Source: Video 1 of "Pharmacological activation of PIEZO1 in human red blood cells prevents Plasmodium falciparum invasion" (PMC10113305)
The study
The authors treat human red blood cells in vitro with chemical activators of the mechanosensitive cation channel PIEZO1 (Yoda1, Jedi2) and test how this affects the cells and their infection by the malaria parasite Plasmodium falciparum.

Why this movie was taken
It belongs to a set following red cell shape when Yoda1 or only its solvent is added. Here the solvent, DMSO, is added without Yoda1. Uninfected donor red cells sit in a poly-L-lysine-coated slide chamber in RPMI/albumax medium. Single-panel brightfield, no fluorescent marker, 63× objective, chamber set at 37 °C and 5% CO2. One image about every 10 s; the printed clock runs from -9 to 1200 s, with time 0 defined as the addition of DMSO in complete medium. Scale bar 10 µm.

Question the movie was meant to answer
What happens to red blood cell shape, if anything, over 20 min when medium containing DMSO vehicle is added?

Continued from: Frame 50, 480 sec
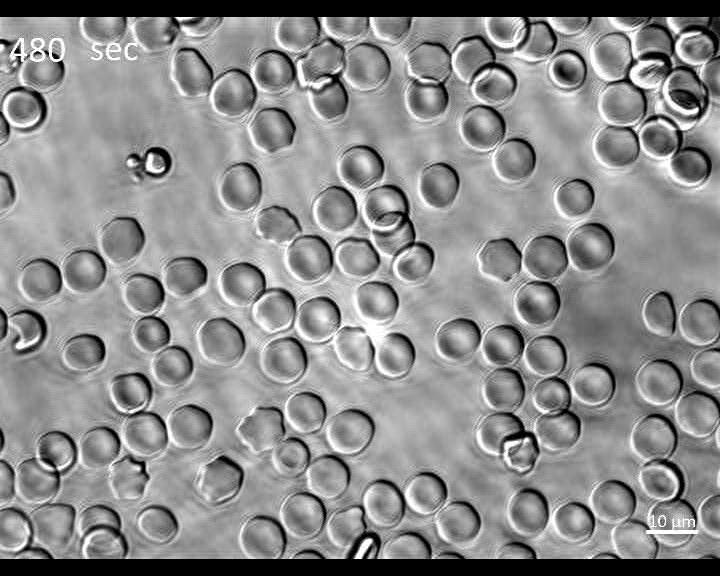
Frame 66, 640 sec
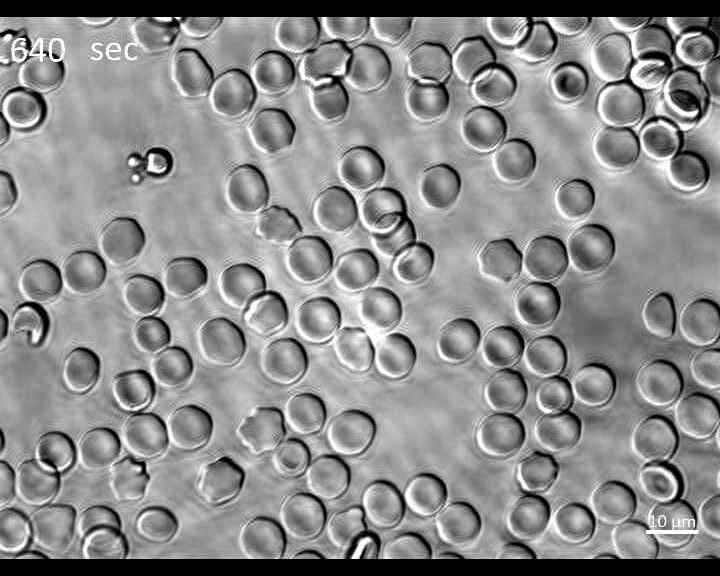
The irregular cell on the lower cluster has come free and settled. It slid off its neighbour mostly by 510 s and spread into a broader, thinner-rimmed polygon, so the compact "crumpled" look I described at 480 s owed much to tilt. Its corners persist, though, so a milder deformity is probably real.

The pale cell in the left part of the central chain, dented and then smoother by 480 s, has become irregular again. Its margin was angular by 530 s, then kinked, with an internal crease, as it shifted about 2 µm onto its neighbour. It is a late arrival whose outline has been polygonal since about two minutes, and its corners deepen when it rides up on a neighbour. Buckling of a partly pinned rim, or tilt, therefore fits better than a new wave of crenation, though a mildly echinocytic cell remains possible.

A left-hand oval cell slid about 4 µm and turned its long axis, and the hook turned too. The half-moon and scalloped cells persist; at almost 11 minutes, most cells remain smooth and full-sized.

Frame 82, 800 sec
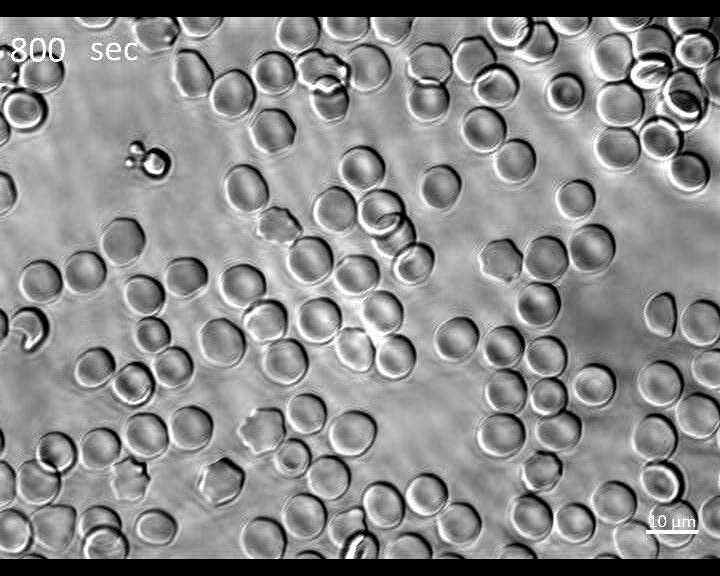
The left-chain disc I flagged at 640 s has only partly recovered: its kinks and crease faded by about 740 s as it slipped back, leaving a blunt polygon rather than a smooth disc. Loss of the crease with the overlap makes tilt or rim buckling more likely than progressive crenation, but its corners belong to the cell. The thick-rimmed cell below the left-hand group lost its straight edge and corner after about 740 s, probably because it turned or a pinned stretch of rim let go. The oval cell beside it slid about 3 µm, mostly after 720 s, and became rounder.

The crinkled cell in the upper cluster went the other way. Its lobes sharpened, and late in the interval it shifted onto the cell below, looking more compact and star-shaped. Its lobes have been there since it settled, which favours a truly irregular, echinocyte-like cell, though overlap exaggerates its edges and its baseline is unknown.

The half-moon, hook and scalloped cells persist. At over 13 minutes, most cells are still smooth and full-sized, so there is no visible sign of widespread Gardos-type water loss in solvent.

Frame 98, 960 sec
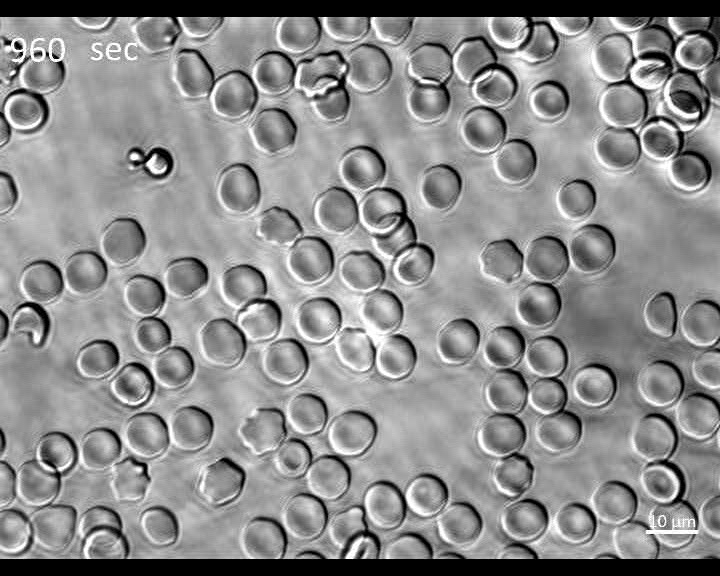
A few loosely held red cells now look more angular, while the smooth majority still only slides and levels. The irregular cell that came off the lower cluster, now at the foot of the lower-right column, moved about 5 µm, mostly by 880 s, and shows several blunt rim projections with little overlap, so it is probably truly crenated, as its wavy edge on settling suggested. In the central chain, a disc that was nearly smooth became polygonal by about 880 s and now has a wavy upper rim. The left-chain disc, never fully smooth, has regained its kinks and crease while overlapping its neighbour; tilt or buckling still competes with reversible early crenation.

The upper-cluster cell remains strongly lobed. Prolonged contact with the chamber surface could crenate susceptible cells, as glass can in other work, but without a solvent-free control DMSO cannot be excluded. A dark, tilted cell at upper right slid about 3 µm and levelled into an ordinary disc. The half-moon and scalloped cells persist, and at 16 minutes there is no population-wide shrinkage or crenation.

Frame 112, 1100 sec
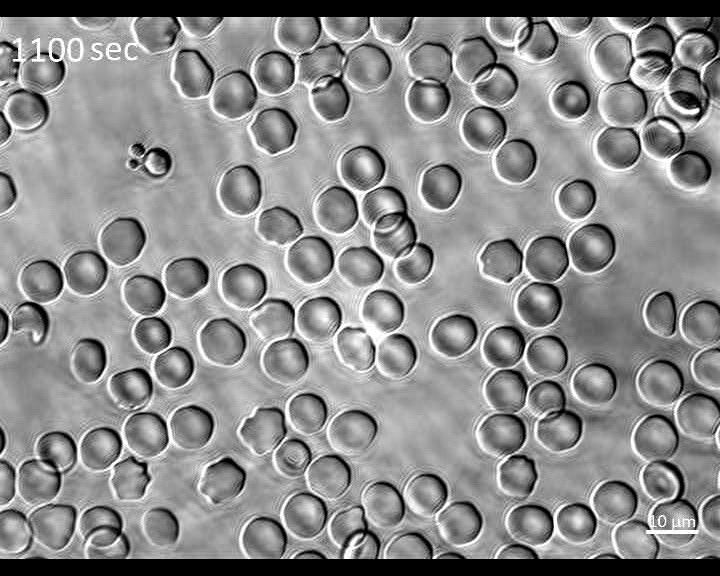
Angular contours in the loosely held red cells are still fluctuating, while the smooth majority only shifts and levels. In the central chain, the disc I described as polygonal kept a dipped, wavy upper rim until about 1060 s and is now a smooth oval, so tilt, brief rim buckling or a mild reversible echinocytic change fits better than progressive crenation, although a refocus near 1090 s accounts for part of the smoothing. The left-chain disc slid about 2.5 µm clear of its neighbour and spread out, yet remains angular, so overlap alone did not create its corners. The thick-rimmed cell below the left-hand group shows a straight edge again, another sign that its outline depends on how it is turned.

The cell at the foot of the lower-right column and the star-shaped cells keep their projections, consistent with lasting deformity. The refocus sharpened their corners, turned the lower-left hexagon into a star with a notched side, and softened the lobed upper-cluster cell and the hook, so none of these counts as sudden worsening or recovery.

The half-moon persists, and after more than 18 minutes in solvent there is no population-wide shrinkage or crenation.

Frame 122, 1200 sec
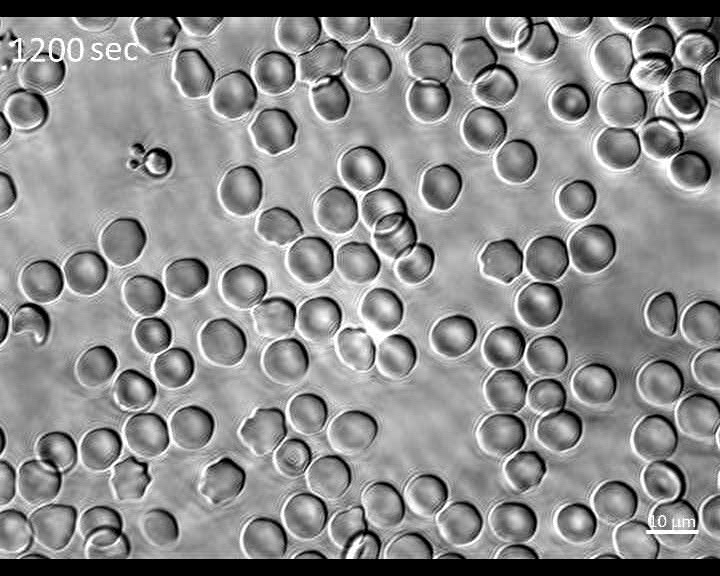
Twenty minutes in solvent ends with the smooth majority still full-sized discs about 8.4 µm across. Over this interval a few loosely held red cells shifted and levelled. Above the scale bar, one smooth cell slid about 3 µm away from its neighbour, and the left-hand oval cell moved nearly 2 µm and became rounder, probably as its tilted rim settled.

The cell at the foot of the lower-right column shifted about 1.5 µm and turned. Its projections changed position and prominence but did not disappear, which supports lasting crenation of that cell. The left-chain disc looked rounder while it lay on its neighbour near 1180 s and is an angular, dented polygon again now, so its irregularity fluctuates without resolving. The lobed upper-cluster cell and the hook look crisper, probably because of focus.

The half-moon and star-shaped cells persist. Vehicle, mixing and polylysine therefore caused transient shear deformation, movement and perhaps a few irregular cells, but no visible population-wide crenation or shrinkage. Outlines alone cannot exclude small volume changes or brief calcium entry, but this is the baseline for judging PIEZO1 agonists.

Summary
Human red cells are haemoglobin-filled discs whose spectrin–actin skeleton stores elastic energy, and their outline reports volume, membrane balance and adhesion. At -9 s most settled cells were smooth discs, though a few were already notched, scalloped or folded. At 0 s the addition flow probably dragged on cells held by polylysine: many became teardrops or domes aligned in one direction. Nearly all had recoiled by 20 s, as an intact skeleton should allow. New cells had arrived by then, and most tipped flat by about 90 s. Two were lobed from the moment they settled and stayed irregular. Loosely held cells slid off neighbours for many minutes, for example in the central chain at 300–480 s, while smooth cells kept their diameter. A minority was angular or star-shaped. Some fluctuated as they moved or tilted, some kept their projections, and a few attached cells became more angular than at baseline. At 1200 s the majority were still full-sized smooth discs.

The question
Vehicle medium caused no population-wide, lasting shape change over 20 min. Apart from the brief stretching at 0 s, most cells stayed smooth and discoid: in 55 smooth cells followed from 40 to 1200 s the median diameter stayed near 8.4 µm, changing by less than 1%. In the companion movie with 1 µM Yoda1, by contrast, many discs become spiculated echinocytes in place. Here roughly a dozen of more than a hundred cells were scalloped, star-shaped or folded at the end, several of them already irregular at -9 s or when they settled. The movie answers the main question clearly but the cause of this minority only partly: flow replaced some cells, tilt and focus altered outlines, and there is no solvent-free control. Outlines also cannot exclude small volume changes or brief calcium entry.

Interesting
First, stretching and recoil took under 30 s; the 10 s frame interval cannot show how much faster, and in microchannels recovery takes tens of milliseconds to about 2.4 s [PMC8303182]. Stretch lets calcium in through PIEZO1 in mouse red cells [PMC4456639], so mixing may itself be a stimulus even in controls. I am fairly sure of the shear and unsure about the channel. Calcium imaging during controlled flow, with and without GsMTx4, would test it.

Second, reshaping was confined to scattered cells. One attached cell at lower left, a barrel with a notched base at 180 s, was a hexagon by about 340 s and star-like at 1200 s; an upper-left cell, merely angular at -9 s, was wavy by about 110–180 s and changed little afterwards. Their neighbours stayed smooth. Cell age, low ATP or a stronger surface effect could explain this; I am moderately sure of the change and unsure of the cause. Density-sorted cells on polylysine, albumin-coated or non-adhesive surfaces, with and without DMSO, would separate these.

Third, the half-moon and the hook kept their deformities for 20 min while others recoiled in seconds. Both already looked abnormal at -9 s, so neither solvent nor shear need have made them. Lost membrane, a remodelled skeleton or adhesion are possible, with low certainty. Detaching them by micropipette and staining spectrin would help.

